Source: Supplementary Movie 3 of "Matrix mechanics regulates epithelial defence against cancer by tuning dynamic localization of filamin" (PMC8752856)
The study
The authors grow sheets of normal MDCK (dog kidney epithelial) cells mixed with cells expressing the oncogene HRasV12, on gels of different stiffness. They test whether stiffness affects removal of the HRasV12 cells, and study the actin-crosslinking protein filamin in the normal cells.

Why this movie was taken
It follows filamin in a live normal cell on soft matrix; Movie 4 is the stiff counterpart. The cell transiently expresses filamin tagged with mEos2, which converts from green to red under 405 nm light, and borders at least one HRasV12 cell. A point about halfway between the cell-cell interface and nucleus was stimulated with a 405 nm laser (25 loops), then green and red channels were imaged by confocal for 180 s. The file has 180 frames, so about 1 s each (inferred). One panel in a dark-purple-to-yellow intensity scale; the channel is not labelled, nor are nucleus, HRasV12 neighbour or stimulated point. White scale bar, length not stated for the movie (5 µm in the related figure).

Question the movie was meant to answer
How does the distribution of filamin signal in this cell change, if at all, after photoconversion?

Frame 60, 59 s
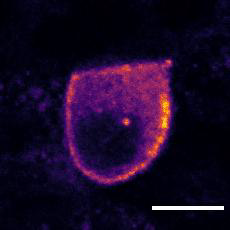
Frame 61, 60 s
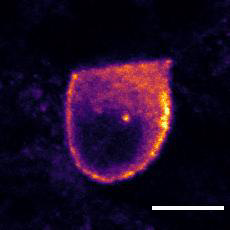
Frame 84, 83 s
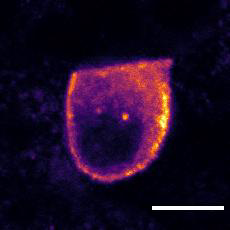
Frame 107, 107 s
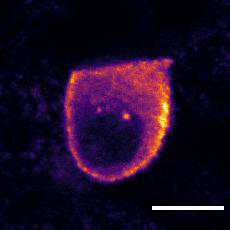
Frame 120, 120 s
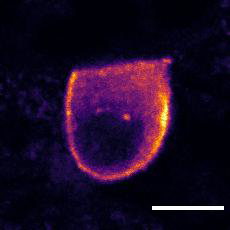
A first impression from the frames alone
A cytoplasmic filamin gradient is renewed at 60 s and then flattens over tens of seconds. Seen: the cytoplasm near the corner is richer at 0 s, becomes strongly so at 60-61 s with an oblique edge toward the opposite side, and is visibly more even by 113-120 s. Signal rises meanwhile along the upper opposite cortex. By 164-180 s the cytoplasm is nearly even across the cell. The second seam does not renew the wedge to the same degree. Established: a freely diffusing protein would probably even out faster in a cell this small. Inference: either much cytoplasmic filamin binds and unbinds on a sparse actin meshwork, giving slow effective diffusion, or a thicker part of the cell is going out of focus. If the wedge marks fresh conversion, this relaxation is the best mobility measurement in the movie.

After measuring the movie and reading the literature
Filamin pulse renewed, then partly spread, once
In one cell, glowing filamin in one corner was suddenly renewed at 60 s, almost certainly by another laser pulse, and then partly evened out over roughly 5-20 seconds in one of three recording blocks, while the edge facing the cancerous neighbour brightened only at the jumps and dimmed between them.

Filamin links actin filaments. The authors marked it with a light-convertible tag to ask where it goes in a normal cell touching an HRasV12 cell. The tests that would settle the first reader's mechanism (red/green ratio, volume marker, free mEos2, a filamin that cannot bind actin) cannot be run on this file, so mechanism stays untested.

What is seen. At frames 60/61 the cell brightens by about a fifth while neighbour and background do not. The gain is graded, 1.5-fold near the corner and 1.2-fold opposite. Over that block the corner-to-opposite ratio falls from about 1.9 to 1.5 with a time constant of 5-20 s, and signal share moves to the opposite side. This fast phase appears in one of three blocks in one cell. The wedge is renewed at one of two seams, and a gradient of about 1.3 remains at the end.

The cause of the renewal is nearly settled. In the stiff-matrix movie a dark laser hole re-opens exactly at frame 61 and refills over 28-47 s, and the figure is labelled 'Repeated photoconversion'. The stiff movie has no step at 120/121; the soft one does, but with a halved spot and nearly uniform gain, suggesting a focus shift.

The cause of the flattening is less secure. Nuclear outline and rim width stay constant in block 2 and fast ratio changes do not follow drift, but rim sharpness falls, mainly after 10 s. A focus contribution remains possible. Bleaching alone cannot make the opposite side rise. Binding and unbinding on actin is natural, and the paper's own bleaching curves show filamin recovering over tens of seconds, but slow movement of a very large protein is not excluded. The stiff movie repeats slow refilling, not the flattening. My diffusion fit is not a usable mobility. Calling this the movie's best mobility measurement is too strong; the refilling hole in the stiff movie is cleaner.

A by-product bears on the paper's reading. Eight definitions of the HRasV12-facing strip all lose signal in three of three blocks, rise only at the two seams, and end with 73-85% of their starting share of the cell's signal. Relative to cytoplasm just beneath, the strip rises slightly in two of three blocks. So the rising kymograph steps in this cell mainly mark new conversion, not visible travel. A reviewer queried those steps; the reply cited frame lag. One cell without a green reference does not overturn the fixed-cell data.

Overall: real, partly in the source, a new case of known slow filamin exchange.

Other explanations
1. Focus or height change as main cause of the block-2 flattening (about 20%). For: rim sharpness falls, mostly between 10 and 25 s; steady upward drift of about 1.2 px in block 2. Against: nuclear outline area flat (2997, 2975, 2929, 2989 px), rim width 11.2, 11.4, 10.4, 11.0 px; opposite side gains share; sharpness is unchanged over the first 10 s on left and bottom while the ratio is already falling. A focus change probably contributes at 120/121.
2. Uneven bleaching (5%): uniform bleaching leaves a ratio unchanged; opposite cytoplasm (75 to 81 at mid-block) and opposite cortex (103 to 116) rise.
3. Gain or display step at 60/61 (2%): neighbour and background do not rise.
4. Splice without new conversion (3%): hole re-opens in Movie 4.
5. Slow movement of a very large or aggregated tagged protein without actin binding: about 30% as the brake; not separable here.
6. Directed travel to the HRas interface (authors' reading), in this movie about 10%: eight strip definitions all lose signal in 3 of 3 blocks (absolute -14 to -20%; cell-normalised -7 to -14%), rise at 2 of 2 seams (x1.22-1.33), and end with 0.73-0.85 of their starting share. Favouring the authors: absolute level does step up across the file, and relative to cytoplasm just beneath it the strip rises slightly in blocks 2 and 3 (1.01 to 1.04; 1.11 to 1.16) but falls in block 1 (1.22 to 1.19). Same type of measure finds enrichment between pulses at the nuclear rim in Movie 4, block 1: rim/cell 1.42 to 1.82 (ROI chosen on its later brightness, so biased upward).

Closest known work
Nearest: PMC8752856 (source, opened): filamin exchange over seconds to tens of seconds by FRAP at interface and perinuclear strips, plus repeated photoconversion. Left as new: only the 5-20 s partial relaxation of a cytoplasmic gradient across one cell, and the within-block decline of the interface strip.
PMC2821400 (opened, keyword passages): L-plastin, a related crosslinker; variant with weaker actin localisation recovers faster than wild type (96% at 20 s). Same idea, other protein, no whole-cell gradient.
PMC4342557 (opened, passages): models FilGAP release from filamin; no filamin mobility found.
PMC3411599 (opened, keyword search): filamin A-EGFP tool; no mobility passages found.
PMC5910415 (abstract only): PyFRAP method for photoconversion dissipation.
PMC3204864 (not in open collection): recalled lead only.

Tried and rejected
Whole-cell diffusion fit: circular and weak. Laser hole in Movie 3: none found, though Movie 4's is plain, so Movie 3's conversion site is unlocated. Green gradient from Fig. 2e: unreadable. Exponentials in blocks 1 and 3: unconstrained. Earlier view that focus was excluded in block 2: withdrawn after the rim-sharpness test. Earlier formal errors on tau: too small, replaced by block bootstrap. Movies 1, 2 and 5 not opened: hour-scale monolayer movies without photoconversion. Searches for filamin mobility: no cytoplasmic gradient study found in the open collection.

